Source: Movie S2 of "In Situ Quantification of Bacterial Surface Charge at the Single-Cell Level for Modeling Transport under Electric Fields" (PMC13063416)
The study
The authors track individual Staphylococcus epidermidis cells, round bacteria without flagella, in a microchannel between two parallel carbon electrodes 680 µm apart, and use their motion to estimate each cell's effective surface charge.

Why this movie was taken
It is part of the tests with an electric field applied, which followed a no-field baseline. The cells are probably in stationary phase. The field strength and pH of this clip are not stated, and the electrodes are not labelled in the frames. Single-panel, unstained differential interference contrast (DIC) imaging on an inverted microscope; no fluorescent marker. Only cells in the focal plane were analysed. Images were typically taken every 200 ms for 10–30 s. The label "T=20s" is the same in the first and last frames, so it may not be a running clock. Scale bar 20 µm.

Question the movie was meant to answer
How, if at all, do individual bacteria move while an electric field is applied, and do they all behave alike?

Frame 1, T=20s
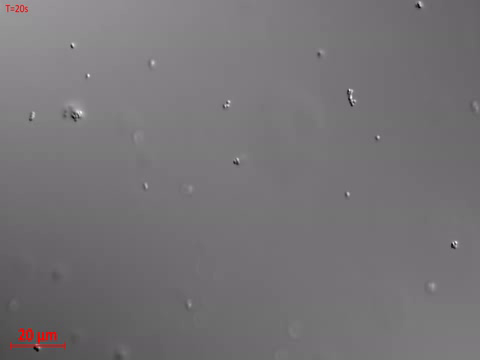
These *Staphylococcus epidermidis* cells have no flagella, so any movement must come from outside them: thermal jostling, settling, flow, or electrical force on their charged surface. In staphylococci generally, the thick peptidoglycan wall carries teichoic acids whose phosphates, along with carboxyl groups, are negatively charged, partly offset by D-alanine esters and other amines. Near neutral pH the balance is usually negative, so a free cell should drift toward the anode, its speed reflecting its effective charge. The channel walls are charged too and can drive electroosmotic flow, which carries cells whatever their own charge. The experiment asks whether individuals differ in this response.

At this moment the population is sparse and already mixed: single cocci lie among pairs, a triplet, a chain-like group about 7 µm long and a larger clump. Such groups fit daughters that stayed attached after dividing in successive planes, or cells that stuck together later. Sharp cells share the focal plane, while faint, blurred ones lie above or below it, so the bacteria occupy several depths. Some sharp cells may be stuck to a wall, where adhesion could outweigh the electrical pull, but one frame cannot separate held cells from free ones, or show whether any are drifting.

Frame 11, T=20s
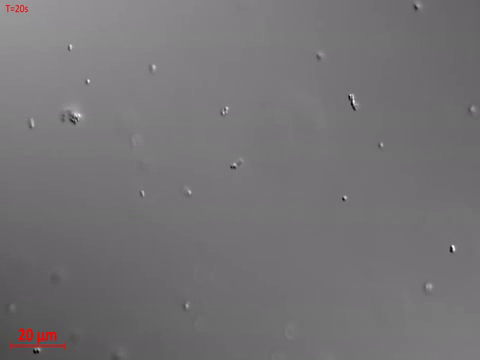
The bacteria are being carried together: nearly every cell and group I can follow, in focus or blurred, has shifted about 1–3 µm with a shared component toward the scale-bar side. The large clump travels with the single cocci, so none of these looks firmly stuck to a wall. Thermal motion is superimposed on this drift. The chain and several small groups change orientation, and one blurred cell comes into focus, showing movement in depth.

A shared direction fits negatively charged cells pulled toward the anode. However, electroosmosis, residual flow or stage drift could do the same, and the electrodes are unmarked. Size need not set the pace, because electrophoretic mobility depends little on size when the ion layer is thin compared with the cell.

Individual paths differ by roughly a micrometre. Many frames are repeats, and the cells take only four real steps here, or about 0.8 s if images are 200 ms apart. Brownian motion alone could still account for that spread, so these differences do not yet demonstrate unequal surface charge.

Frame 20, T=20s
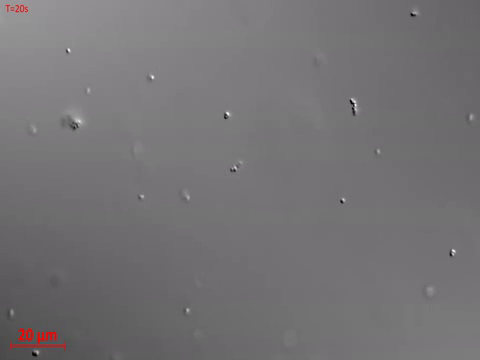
The cocci keep drifting together toward the edge of the field that carries the scale bar, and the direction is now clearer. Over this interval the cells I can follow moved roughly 1-3.5 µm along this axis, while their sideways shifts scatter around zero. That sideways scatter gives a rough measure of thermal motion. The spread along the drift looks somewhat larger: two neighbours about 14 µm apart moved roughly 1 and 3.5 µm. Unequal charge could produce this, but so could electroosmotic flow that varies with depth. Several sharp cells are among the slowest, and the 3.5 µm traveller blurred as it left the focal plane, so depth deserves suspicion. Positions barely change between some frames, possibly repeated images, so apparent pauses need not be real.

The clump stays intact as it drifts. The chain rotates and straightens, and a small group turns compact, probably by tipping end-on, so some apparent single cocci may be pairs.

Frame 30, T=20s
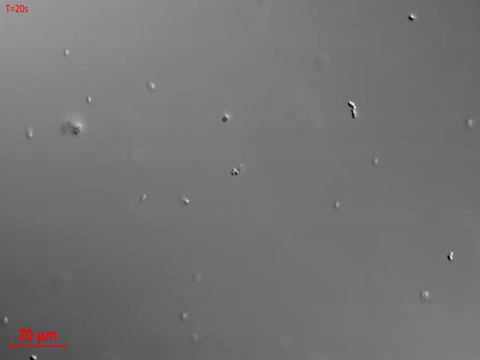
The bacteria are still being carried toward the scale-bar edge, about 1.6 µm on average. The differences between individuals now look mostly thermal: among about twenty cells and groups, the spread along the drift is roughly 0.8 µm, and so is the spread across it. This weakens my earlier suggestion of extra variation along the drift, and the sideways motion is not centred on zero here but leans slightly to one side.

Size fits this reading. The chain, the central group and the clump advance about 1–1.6 µm, whereas small cells range from almost none to just over 3 µm. Larger groups meet more viscous drag and diffuse less, so they trace the shared drift more faithfully. Any charge differences must be smaller than this scatter over so short an interval; longer tracks would average it out.

Several cocci sharpen or blur as they wander in depth. The chain develops a kink, suggesting a flexible junction between its cells, although tilting could look similar.

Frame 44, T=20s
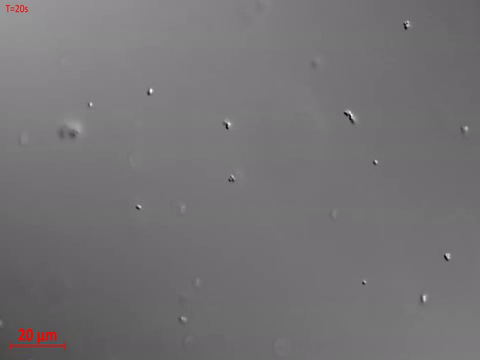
The cocci continue to be carried toward the scale-bar edge, about 2 µm on average, with a clearer sideways component of about 1 µm. This makes the shared drift oblique, so the electrical force, flow or stage drift need not lie along one image axis.

My claim that larger groups trace the drift more faithfully now looks too simple: the chain and two central groups advance about 2.7 µm, but a small group near the far side moves only about 0.4 µm and the clump under 1 µm, though blurring makes its centre uncertain. Thermal scatter, local flow or charge could each explain the lag.

The bacteria also wander in depth in both directions: some sharpen and one new coccus enters focus, while others fade. That fits diffusion better than uniform settling. The chain rotates, and a compact body turns to reveal several lobes, supporting the warning that apparent single cells can be groups.

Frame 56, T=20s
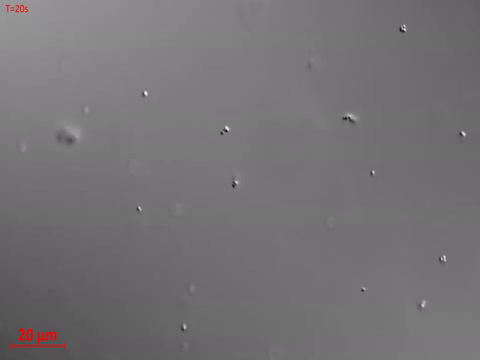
The shared drift persists at about 2 µm toward the scale-bar edge and just under 1 µm sideways, so whatever drives it has not visibly changed. Among about twenty bacteria and groups, spread is again similar along and across the drift, roughly 0.9 µm, as expected if isotropic Brownian motion dominates the differences.

Individual pace is not consistent: the chain, among the faster bodies before, now advances only about 0.8 µm, while the lagging clump advances nearly 2 µm. Those earlier differences therefore look more like chance motion than stable differences in charge, although rotation and blur make both centres uncertain. A small coccus near the chain covers almost 4 µm, but one interval cannot show that it is unusually charged.

The upper central group turns and exposes a coccus set apart from its neighbours. It may be loosely attached or revealed by rotation, so separation is not established. Depth wandering continues both ways, with two bodies sharpening and another fading.

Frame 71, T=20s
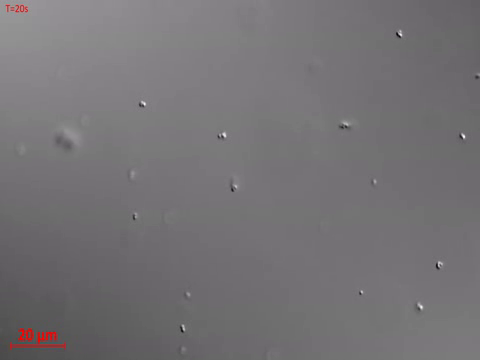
The steady push on the bacteria continues: they advance about 1.9 µm toward the scale-bar edge and 0.9 µm sideways, much as before, with roughly a micrometre of individual scatter. The shared velocity shows that the driving process persists, but still does not separate electrophoresis from flow or stage drift.

The small coccus below the chain moves about 3.5 µm. If it is the fast cell of the last interval, its repeated lead makes it a better candidate for a real difference, although depth-dependent flow remains possible. Cells near the scale-bar edge average less than those farther away, so local flow deserves suspicion too.

The upper central group turns and travels as a unit, with its outlying coccus still alongside, favouring attachment over separation. Two apparently single bodies to its left now show two lobes, probably diplococci turning side-on. Diffusion in depth continues: a faint cell between them sharpens, while another near the clump fades and the clump blurs further.

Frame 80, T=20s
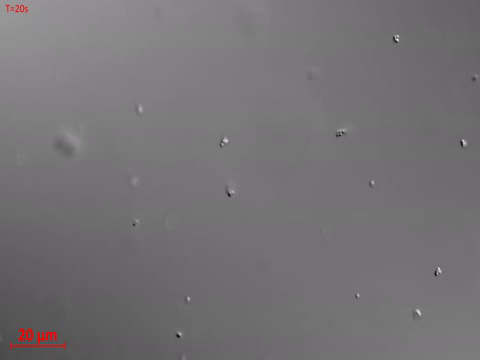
The same push carries the whole population, and now it works faster. Over about twenty bacteria and groups, the advance toward the scale-bar edge is again about 2 µm, but in only about two-thirds of the last interval's time, judging by the number of distinct images. The main drift has therefore quickened by nearly half, while the sideways part falls to about 0.4 µm. A change averaged over the whole population points to something around the cells, such as flow, field or stage motion, rather than to their individual charges.

The small coccus below the chain, which I proposed as unusually mobile, now advances only about 0.6 µm and is among the slowest. Its earlier lead was probably chance diffusion or depth-dependent flow rather than a fixed high charge. Cells near the scale-bar edge keep close to the rest, so my suspicion of a local flow difference weakens too.

The upper central group swings by about 45° with its outlying coccus still alongside, strengthening the case for attachment. The diplococcus to its left turns early, then blurs progressively as it leaves the focal plane, while the chain tilts and advances about 2.5 µm intact.

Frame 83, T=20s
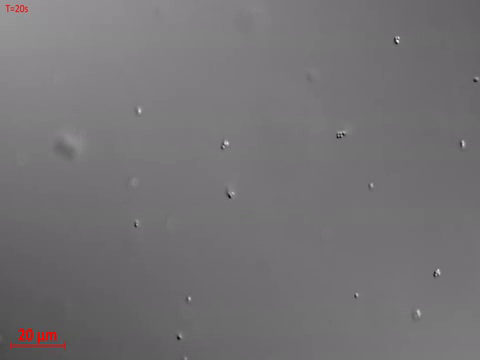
The bacteria are still being carried toward the scale-bar edge, but only about 0.5 µm on average, against roughly 2 µm before, with almost no shared sideways shift. Individual scatter also shrinks, to about 0.3 µm on each axis. Drift distance grows in proportion to time, while Brownian spread grows with its square root. A fourfold smaller drift with about half the scatter therefore fits a shorter interval better than a weakened field, which would have left the thermal scatter unchanged. The fixed label cannot confirm this.

Two small cocci in the half nearer the scale bar barely move or slip slightly backward, while the upper central group advances about 1 µm. Brownian steps can outweigh such a short drift, so these cells need not be weakly charged or stuck.

The central groups and chain stay intact. One diplococcus turns, and the blurred one left of the upper central group sharpens again, so its earlier fading was reversible wandering in depth.

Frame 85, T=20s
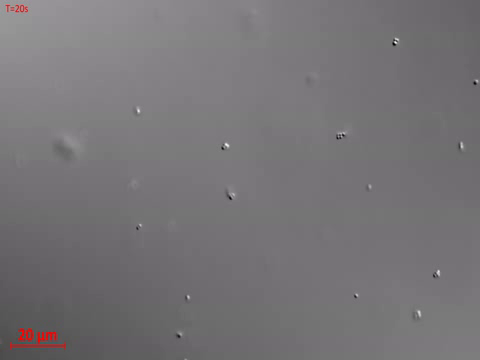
The bacteria still creep toward the scale-bar edge at about 0.4 µm on average, matching the previous short step, with little sideways shift. Scatter is roughly 0.4–0.5 µm on each axis, so the drift is no larger than a single Brownian step.

The lag looks regional. Groups and cocci nearest the scale-bar edge advance hardly at all, and two neighbouring cocci there slip back about 0.5 µm or more, while most bacteria farther away advance 0.3–0.9 µm. A local flow difference could do this, and would explain neighbours sharing a lag more easily than matching surface charge. Yet the regional contrast is no bigger than one cell's thermal step, so chance is enough to explain it with so few cells over so short an interval.

A diplococcus in the half away from the chain covers about 1.5 µm obliquely while turning to show two distinct lobes. The upper central group turns more compact with its cells still together, so rotation, rather than any change in attachment, probably accounts for its new outline.

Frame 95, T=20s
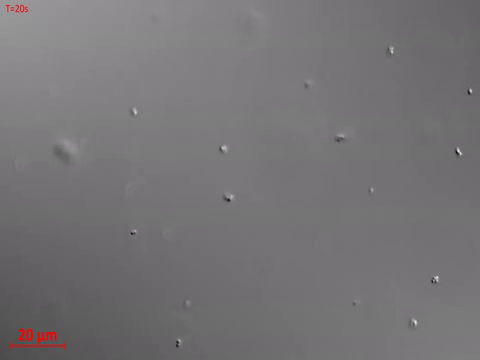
The shared drift is back to about 2 µm toward the scale-bar edge, with 0.9 µm sideways. Thermal scatter has also risen to 0.8–0.9 µm on each axis, so the two smaller steps before this probably spanned less time rather than a weaker push.

The regional lag does not hold: bacteria nearest the scale-bar edge now advance about 2–3 µm, among the faster ones, while the chain and both central groups manage only about 1 µm. That reversal argues against a fixed slow zone or fixed differences in charge, though changing flow remains possible. The coccus below the chain shifts sideways against the rest by about 1 µm, plausibly by diffusion.

The diplococcus in the half away from the chain tumbles through steep and nearly level orientations with both lobes attached. Such reorientation fits rotational Brownian motion of a micrometre-sized pair, with no sign that the field holds it in one alignment. Two small bodies near the scale-bar edge fade in depth while another elsewhere sharpens.

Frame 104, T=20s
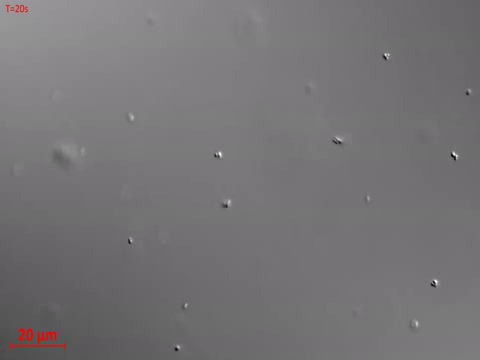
The shared drift continues to carry the bacteria about 1.7 µm toward the scale-bar edge and 0.8 µm sideways, close to the previous full-sized step. The push therefore seems steady, with roughly 0.8 µm of individual scatter on both axes, again what isotropic Brownian motion would give.

The small coccus below the chain leads once more at about 3.3 µm, after lagging earlier. Dismissing its speed as chance may have been premature, but the diplococcus in the half away from the chain travels nearly as far, so neither stands out as clearly more charged.

That diplococcus swings progressively from level to steep with both lobes attached, adding to the evidence that the field does not hold it in one alignment. The upper central group also turns, exposing two distinct lobes side by side. A faint coccus beside the clump becomes clearer while another in the lower half fades, so wandering in depth still runs both ways.

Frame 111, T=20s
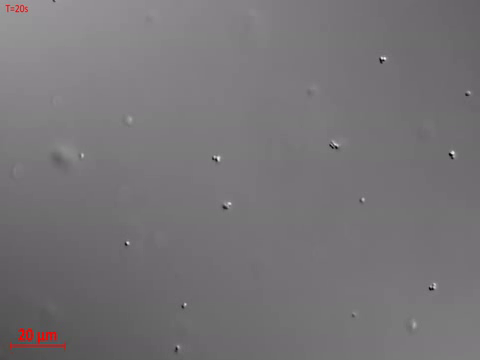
The population is still being carried, but with a small step: about 0.6–0.7 µm toward the scale-bar edge and 0.6 µm sideways, with 0.6–0.7 µm of scatter on each axis. Judged by distinct images, the interval is only about a quarter shorter than the last, too little to account for the drop. The advance almost stops at first and then resumes, while the cells keep jostling as before. Undiminished thermal motion means time was passing, so the shared push itself faltered briefly. Simultaneous loss across the population suggests flow, field or stage motion, not a change in each cell's charge. A sharp coccus appears at the margin opposite the scale bar, consistent with drift carrying cells into view.

The small coccus below the chain goes about 2 µm sideways but only 0.4 µm along the main drift, so its earlier lead was not sustained. Two small cocci near the scale-bar edge barely advance.

The triplet farthest from the scale bar turns compact and then shows its lobes again, so cells disappeared from view by rotation, not detachment. The tumbling diplococcus now looks like a single coccus, probably end-on. Cells beside the clump and below the chain sharpen while others blur, as depth wandering continues.

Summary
*Staphylococcus epidermidis* has no flagella, so outside forces move these cells: a shared push with Brownian motion added. Wall teichoic acids and carboxyl groups generally make staphylococci negatively charged (about -17 mV zeta potential for *S. epidermidis* in one study, PMC6394969), so a field should pull them toward the anode, while charged channel walls can also drive electroosmotic flow.

The label stays at T=20s and most frames are repeats: there are 47 distinct images, or about 9 s if they are 200 ms apart. From first to last, thirteen bodies I could follow moved about 14–23 µm (mean 17–18) toward the scale-bar edge, near 1.9 µm/s at that timing. All also drifted toward the scale bar's own side, averaging 6–7 µm. Compared with a typical interval, drift grew about ninefold and scatter only about threefold (to 2.6–2.9 µm on each axis), as drift plus a random walk predicts. The scatter implies diffusion near 0.3–0.4 µm²/s, about right for micrometre-sized bodies in water. The shared drift was uneven: it quickened at times and almost stopped for single images, most clearly in the last interval, while thermal jostling continued. Groups tumbled and mostly appeared to stay together, cells wandered in depth, and none of the thirteen was held to a wall.

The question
The movie answers it partly. Single cocci, pairs, chain and clump all drift the same way. They differ in distance, up to about 23 µm for the small coccus below the chain, but being ahead in the first half did not predict being ahead in the second, and the spread is what their step-to-step scatter would produce. Diffusion therefore explains most of the differences, though small charge differences could be hidden. The clip cannot show that the field causes the drift. Electrodes, field strength and timing are unmarked. In the paper's no-field clip, all fourteen bodies followed also shifted to one side while blurred background marks stayed still, so shared drift alone is not evidence of a field. In another clip from the field experiments the cells drift the opposite way, but its polarity is unknown. Electrophoresis, electroosmosis, residual flow and stage drift remain possible, and the shared pauses point to something common to all cells.

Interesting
1. The large clump is mostly sharp at the start, blurs steadily from about a quarter of the way through and never refocuses, while small cells enter and leave focus. It may be settling, since sedimentation speed rises with size. Confidence is low, from one clump of unknown depth direction. Focus stacks with the field off would test it.

2. The group at the margin opposite the scale bar moved about 13 µm sideways, twice the mean. Other bodies near that flank moved about 7–9 µm and those on the clump's side about 5–8 µm, against roughly 4–6 µm in the centre, so the pattern is not a simple gradient. It could be uneven flow, chance or, less likely, a charge difference. Confidence is low. Uncharged tracer beads and field reversal would separate these.

3. The chain is elongated at first, kinks and turns, then shows a compact outline with four or more lobes late in the movie and parallel bars at the end. It may be tumbling or folding at flexible junctions between daughters. Tumbling is likely, folding uncertain. Fast three-dimensional imaging with a wall stain would distinguish them, and comparing field on and off would test for alignment.

